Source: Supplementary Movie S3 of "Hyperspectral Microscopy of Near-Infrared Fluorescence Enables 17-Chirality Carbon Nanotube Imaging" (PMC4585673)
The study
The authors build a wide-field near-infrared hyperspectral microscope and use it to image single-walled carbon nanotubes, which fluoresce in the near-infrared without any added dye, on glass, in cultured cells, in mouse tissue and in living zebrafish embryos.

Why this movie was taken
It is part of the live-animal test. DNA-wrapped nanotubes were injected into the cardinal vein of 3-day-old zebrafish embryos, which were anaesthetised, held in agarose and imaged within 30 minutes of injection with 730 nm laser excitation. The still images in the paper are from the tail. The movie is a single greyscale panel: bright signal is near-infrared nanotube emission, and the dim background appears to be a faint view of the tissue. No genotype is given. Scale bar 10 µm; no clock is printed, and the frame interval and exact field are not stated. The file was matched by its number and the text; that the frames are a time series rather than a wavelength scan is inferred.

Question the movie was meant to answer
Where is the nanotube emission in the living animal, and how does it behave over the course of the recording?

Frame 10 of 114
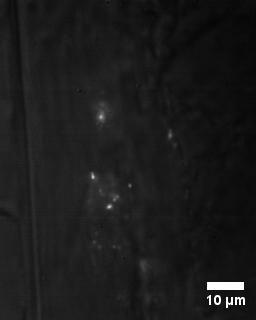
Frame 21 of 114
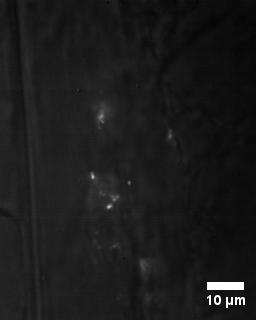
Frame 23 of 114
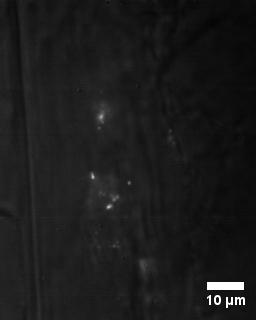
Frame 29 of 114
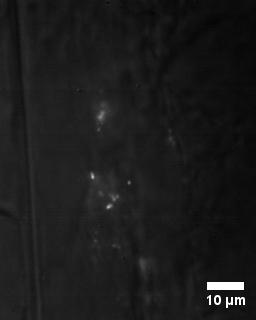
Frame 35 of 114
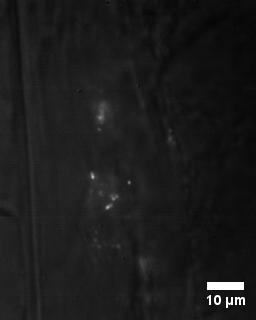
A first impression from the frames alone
Dim nanotube points use one curved route in both directions, fast outward and slow back. Seen: a dim spot rests until about frame 3, then moves about 4.5 µm along a curve toward the chain by about frame 10 (roughly 0.8 µm per frame) and stops. From about frame 74 a dim point goes back over nearly the same ground at about 0.2 µm per frame, with pauses, small slips and a bend. It ends within about half a micrometre of the first spot's starting place, while the bright spot beside it never moves. Inference: a shared two-way path suggests a fixed structure such as a cell edge, fine channel, membrane fold or cytoskeletal track. The roughly fourfold speed difference suggests two driving processes, for example slow interstitial or wall-adjacent plasma outward and active or membrane-bound motion back. Steady flow alone cannot drive both. No clock is given, so motor transport cannot be judged directly.

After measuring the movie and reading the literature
Nanotube speck shuttles inside a fish cell
In one living zebrafish, a faint speck of nanotube light ran quickly down a curved path in a cell-sized area, and later a speck (perhaps the same one) climbed slowly back along nearly the same path, which looks like the ordinary hauling of compartments inside a cell but was not tested as such.

Nanotubes injected into the blood of a zebrafish larva are reported to end up in cells of the vessel wall. In this movie one faint speck, in a roughly cell-sized glowing area, makes a striking journey. It rests for three frames, then runs about 4.4 µm down a smooth curve by frame 9, at 0.74 µm per frame. Between frames 74 and 101 a speck climbs back at about 0.25 µm per frame, slips once, and ends about 0.5 µm from the first start. That is one run each way, in one area of one movie.

The movement is real. A kymograph shows unbroken slanted lines, a mid-route patch lights up only as the speck passes, and stage drift is at most 0.3 pixel. Three filter sizes give the same speeds, three to 3.7 times faster outward.

Whether both runs use one identical track is less clear. The raw paths lie 0.34 µm apart, always to the same side, well beyond the 0.03-0.07 µm scatter of a resting speck. Correcting for slow local movement brings them to 0.11-0.24 µm with the three nearest landmarks, but a fourth, isolated spot that itself travels 2.4 µm makes the match worse. A chance match in direction is unlikely: 6 of 180 turned copies fit as well. One shifting track or two parallel tracks both remain possible.

The story is also richer than first described. The speck meets a resident speck, the two become one blob and part again, one makes a 2.7 µm side trip and nearly fades out at frames 66-69, and a speck returns to the junction before the slow climb. We cannot say the same particle went and came back.

What drives it is untested: there is no clock, cell marker, microtubule image, drug or flow stop. The simplest account is nanotubes inside an endosome hauled by motors. Fluid drift outward is unlikely because the speck starts and halts abruptly beside bright neighbours that creep half a micrometre in the whole movie. Two speeds need no separate process: vesicles with dynein and kinesin-3 alone run, pause and reverse. Movement at the cell surface remains possible.

The source paper uses the movie only to suggest uptake by endothelial cells; its text, Fig. 4 and Fig. S12 do not describe the motion. The behaviour is familiar: gold particles in cultured cells merge, kiss and run, and go back and forth, and single particles in zebrafish brain vessel walls move in directed spells. This is a pleasing single example of a known kind; the other two movies cannot test it.

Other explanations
(1) Fluid flow outward with active return: about 0.05. Against: abrupt start and stop, both runs on nearly one curve, bright neighbours drift only 0.4-0.6 µm in the whole movie. Not excluded by a flow-stop test. (2) Cell-surface or actin-driven movement, such as a ruffle or membrane fold: about 0.12; needs markers; the a check authors name actin for similar motion. (3) Fixed spots brightening in turn, focus or stage drift, dropped frames: <0.02. Within the leading reading: two different particles rather than one returning, about 0.4; two parallel tracks or a shifted track rather than one fixed track, about 0.5 (inference).

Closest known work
Nearest in behaviour: PMC5460036 (opened in part). DNA-coated gold in cultured cells moves on microtubules with 'chase and merge', 'kiss and run', 'back and forth' and 'stop shot'; nocodazole drastically cuts mobility. Same: directed runs, pairing, parting, reversal. Differs: gold, culture, with microtubule evidence that this movie lacks. Nearest in setting: PMC12363862 (opened in part). Single particles in 3-dpf zebrafish brain vessel walls show slow (<1 µm/s), intermittent directed motion read as intracellular. Differs: particle, brain, no retraced route in the passages read. Left as new: one near-retraced, branched route of nanotube emission in a live fish. Others opened in part: PMC10662051 (purified dynein and kinesin-3 give runs, pauses and reversals, with different single-motor speeds), PMC9845747 (review of bidirectional endosomes), PMC5482975 (endolysosomes pass, pause, switch or reverse at microtubule crossings), PMC6579510 (fast and slow mitochondrial states in zebrafish axons), PMC9665412 (caudal-vein scavenger endothelium takes up nanoparticles). PMC4585673: source paper, opened.

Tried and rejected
Sequential brightening: rejected. Drift and dropped frames: rejected. Tracking artefact of one filter: rejected, same result at three filter sizes. Chance match of direction: 6 of 180. Proof of one identical track: failed, raw offset exceeds scatter and the correction depends on the landmark. Frame interval from flow or heartbeat: no shared period. Repeat in S1 and S2: wavelength scans. One continuous identity over frames 10-74: not established.

